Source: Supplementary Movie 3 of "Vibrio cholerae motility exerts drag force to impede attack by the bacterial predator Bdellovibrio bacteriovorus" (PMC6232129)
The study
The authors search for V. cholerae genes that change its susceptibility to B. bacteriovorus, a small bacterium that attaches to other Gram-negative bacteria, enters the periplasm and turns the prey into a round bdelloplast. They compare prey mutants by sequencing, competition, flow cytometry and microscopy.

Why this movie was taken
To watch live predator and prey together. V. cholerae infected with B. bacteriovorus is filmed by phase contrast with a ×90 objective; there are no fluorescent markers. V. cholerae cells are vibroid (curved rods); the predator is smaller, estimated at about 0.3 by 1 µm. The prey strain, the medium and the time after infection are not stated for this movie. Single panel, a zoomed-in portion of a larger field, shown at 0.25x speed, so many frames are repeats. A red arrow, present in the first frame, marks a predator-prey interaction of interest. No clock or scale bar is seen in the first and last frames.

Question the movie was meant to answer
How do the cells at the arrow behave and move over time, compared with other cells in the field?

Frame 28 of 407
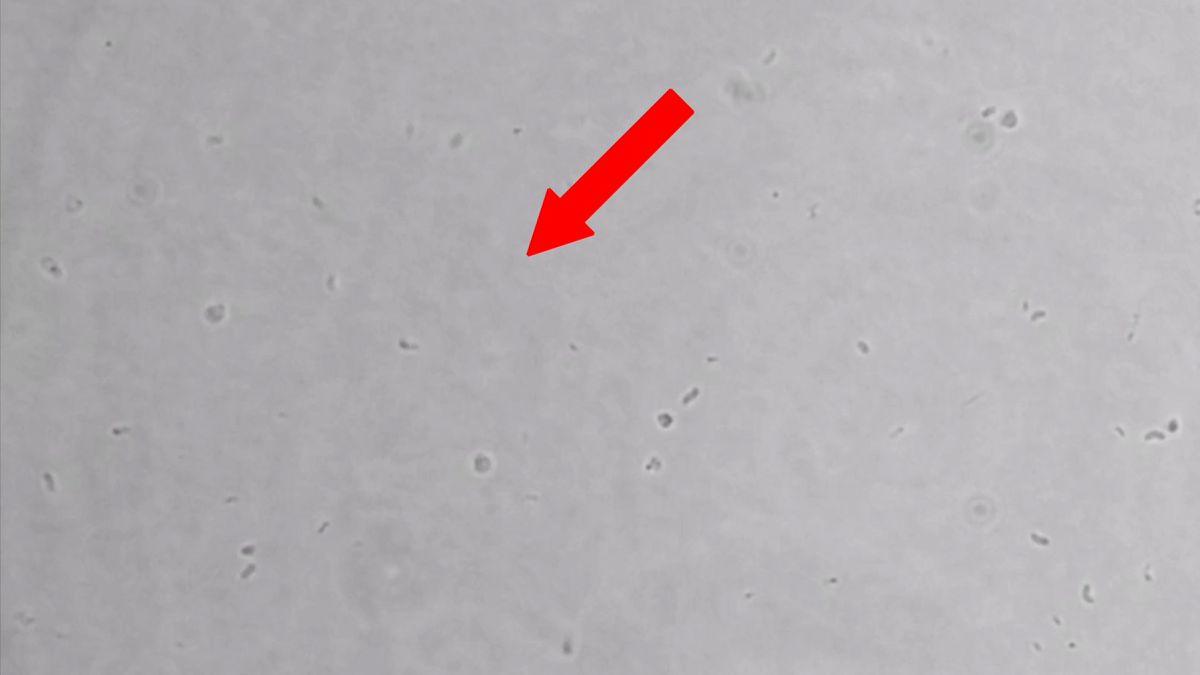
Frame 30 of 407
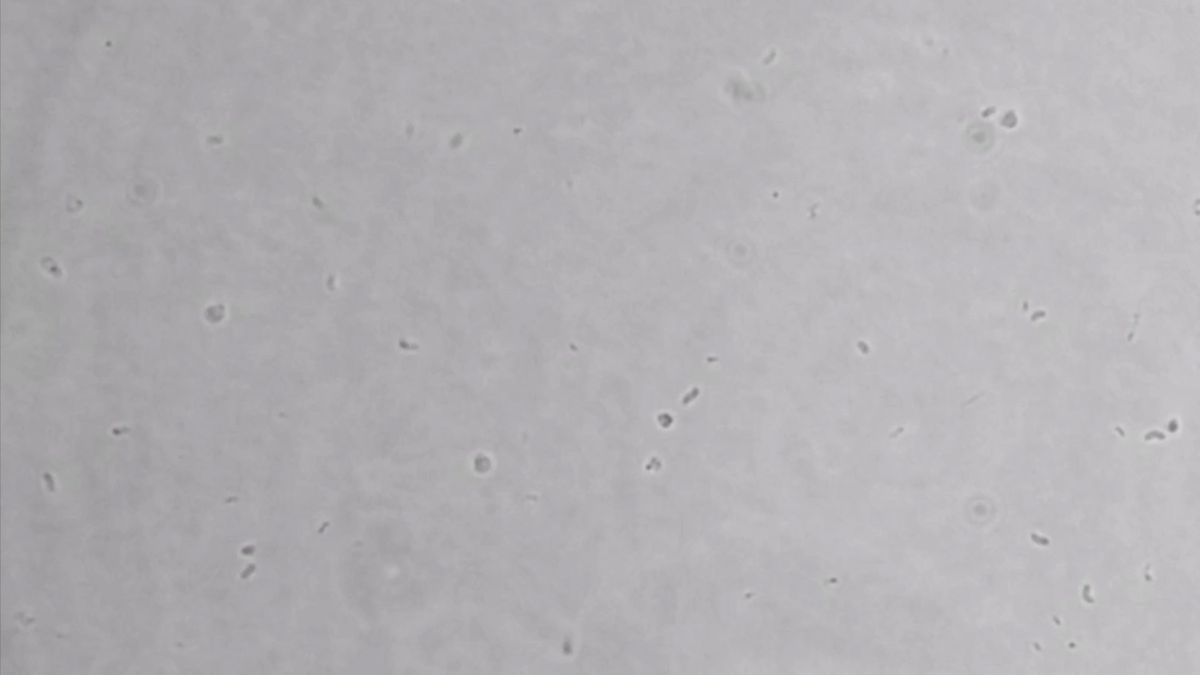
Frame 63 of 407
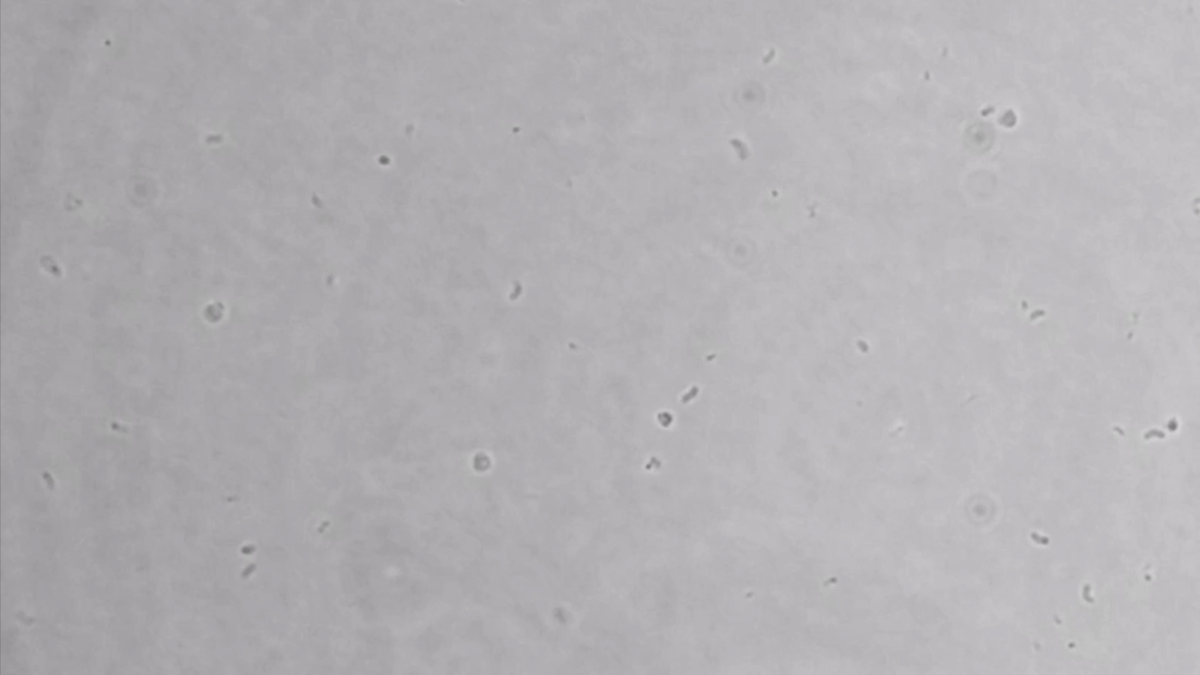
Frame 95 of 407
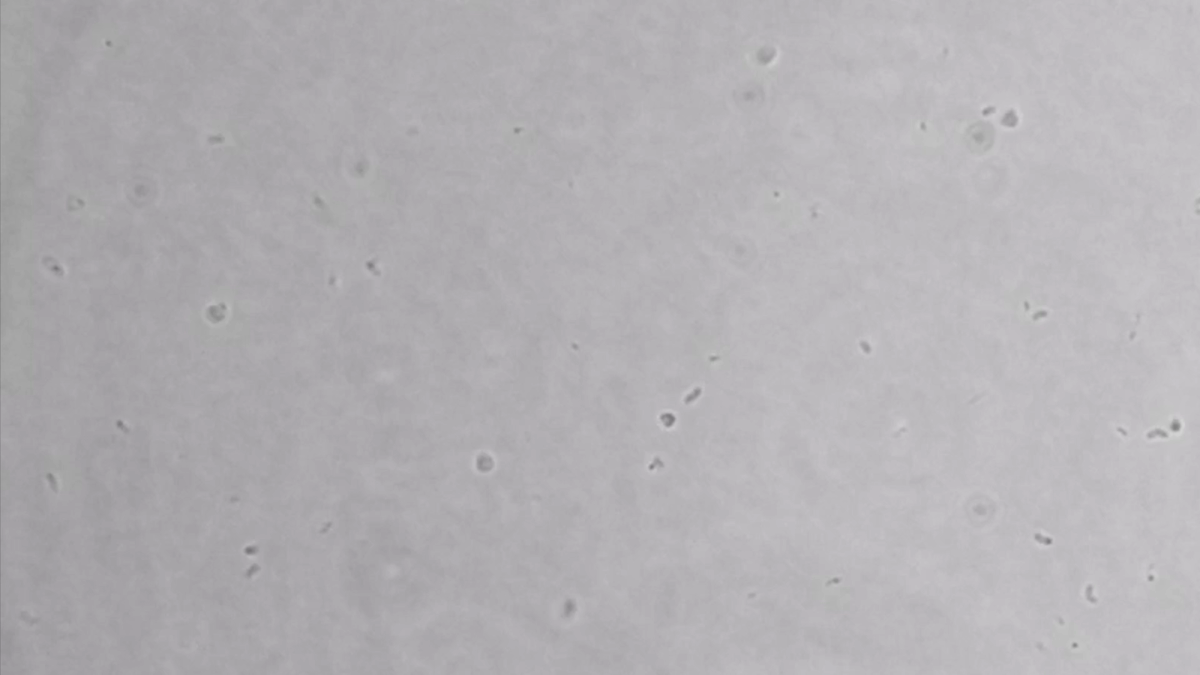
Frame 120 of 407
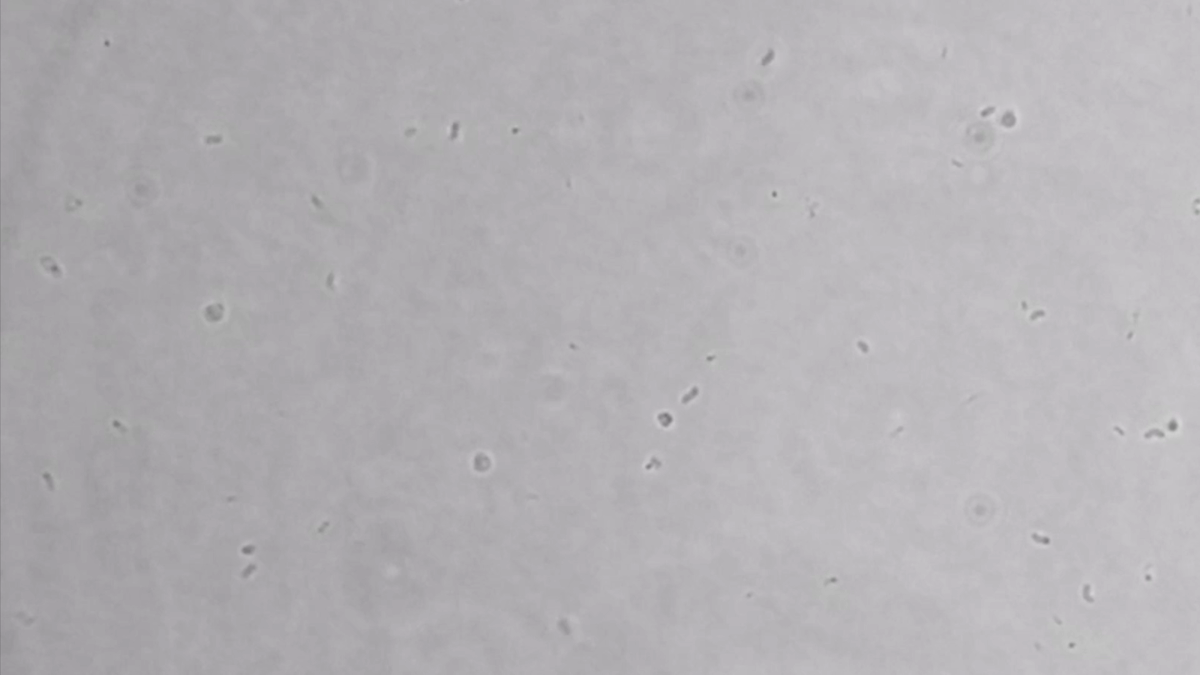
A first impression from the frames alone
One initially moving cell decelerates, stops and stays as a slowly drifting defocused body to the end. Seen: the compact dark cell moves several lengths in a nearly straight line (28-70), slows progressively (70-95), turns into a ring-like defocused body, and what looks like the same body stays near that spot to frame 405. It drifts only about two cell lengths while still rods keep their places. The notes read the slowing as movement along the optical axis and do not connect it with the ring. Known: prey lose motility during Bdellovibrio attack. Inference: this may be the best candidate for a motility-loss event in the movie, better than the arrowed cell. A vibrio that swam out of focus and then idled or loosely stuck at another depth is equally possible.

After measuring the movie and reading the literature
Idle vibrio swims briefly, then idles out of focus
One cell that was already slow and out of focus made a brief run through the focal plane, then drifted like a passive particle to the end of the short clip; no predator is visible on it, and idle cells that can swim also occur in the uninfected control.

What is missing comes first: nothing here can show whether a predator was attached, depth is uncalibrated, and the control clip contains no cell that was caught stopping and staying idle. The statement concerns one cell.

The first reader saw a dark vibrio slow down, become a blurred ring and stay, and suggested motility loss to a predator. The continuity is right. The clip has about 102 distinct captures; the body is followed through all of them, and the ring's site is empty before it arrives.

The beginning is wrong. At first the body is already out of focus, creeping at 1-3 px per capture. It peaks at 12 px per capture as it comes into focus, then slows as it blurs again. By about frame 123 its blur is constant, so travel in depth has also ended. Part of the rise and fall may be a changing angle through the focal plane, but the end is a real halt.

It then behaves like a free passive particle: random steps of 2 px per axis and about 40 px of drift. Five of five fixed objects show no growing displacement. The drift is uneven, and another free body moved the opposite way, so uniform flow is not established.

Is this predation? The sample was infected at MOI 10 for 20 minutes. A run followed by a long idle occurs in 1 of 14 swim tracks in Movie 3 (this cell), 1 of 14 in infected Movie 2 and 0 of 10 in uninfected Movie 4. That difference is far too small to mean anything; the infected clips come from one field, and the detector misses cells that stop out of focus. Meanwhile 2 of 10 tracks in the uninfected clip are idle cells that later swim off, one fading into a ring. These go from idle to run and look surface-bound, so they are not exact matches. They do show that an idle vibrio need not be a victim.

The paper's Figs 3 and 4, Supplementary Fig. 7 and the text and supplement passages I read describe dragging, attachment, rounding and average speed, not stopping. The nearest opened study, PMC8478464, reports brief decelerations of uninfected V. cholerae without full stops; it excluded slow cells. Only the longer idle of one cell is left, without a cause.

My reading: the cell's run ended and it then idled unattached (about 80%), most likely through ordinary intermittent or poor motility (about 65%). Attack remains possible (about 8%). Refocusing or a labelled predator would decide.

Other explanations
1. Predator attack abolished motility (first reader's inference), about 8%. For: MOI 10, 20 min infection; run-then-idle 2/28 tracks in infected clips, 0/10 uninfected. Against: slow before its run; no predator or rounding resolved; idling also occurs uninfected.

2. Constant-speed swimming with only the angle to the focal plane changing, about 10%. For: peak speed coincides with focus. Against: blur radius and position both level off, so real speed falls at the end. It may explain part of the rise and fall. Untested: no depth calibration.

3. Stuck to another surface, about 3%. Against: MSD versus 5 fixed objects. A loose tether is not excluded: x-MSD saturates, though y drifts 40 px.

4. Attached predator slowing or driving a cell, about 5-10%. For: the target peak (12.1) is below the Movie 3 median (24.7). Against: peaks in Movie 3 range from 8.7 to 34; no predator seen.

5. Identity swap or pre-existing ring, under 2%: track continuous, site empty beforehand.

6. Stage or focus drift: fixed cells keep place.

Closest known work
Nearest opened: PMC8478464 (passages), 3D tracking of V. cholerae in buffer. Same: speed falls during a run while direction is kept. Differs: events average 0.12 s, swimming 'never appears to stop', tracks averaging below 20 um/s were excluded; typical motile fraction above 85% in their best growth medium. Left as new: only one longer idle after a run in a predator-treated sample, cause unknown.

PMC6232129 (opened): same experiment; prey keep moving with predator attached.

PMC9198570 (abstract only): Rhodobacter sphaeroides swims with short stops; another species.

PMC2797640, PMC10482364 (opened, passages): predator motility and predation genes; no timing of prey arrest in what was returned. The searches found no cell-by-cell timing of prey arrest, but were few.

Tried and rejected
My first draft said Movie 4 had no equivalent; a systematic count then found 2 of 10 idle-then-run tracks there, so I withdrew it. An earlier automatic 'STOPS' flag in Movie 4 (from frame 301) was a linker jump to a fixed, turning rod. The automatic slow-run test did not flag the target (slow run 8, before its run) because the dark-blob tracker loses rings, so it undercounts cells that stop out of focus in all movies. A plain intensity tracker jumped to neighbours at frames 2-10 and 54-58; background subtraction fixed it. Misplaced static controls were redone. A bottom-edge cell in Movie 3 slowed at times but left the field. Ring asymmetry stayed near -160 degrees, giving no evidence on rotation. Movie 2 ring B tracking failed (score 0.2). Frame rate and scale are not given, so no physical speeds are claimed.

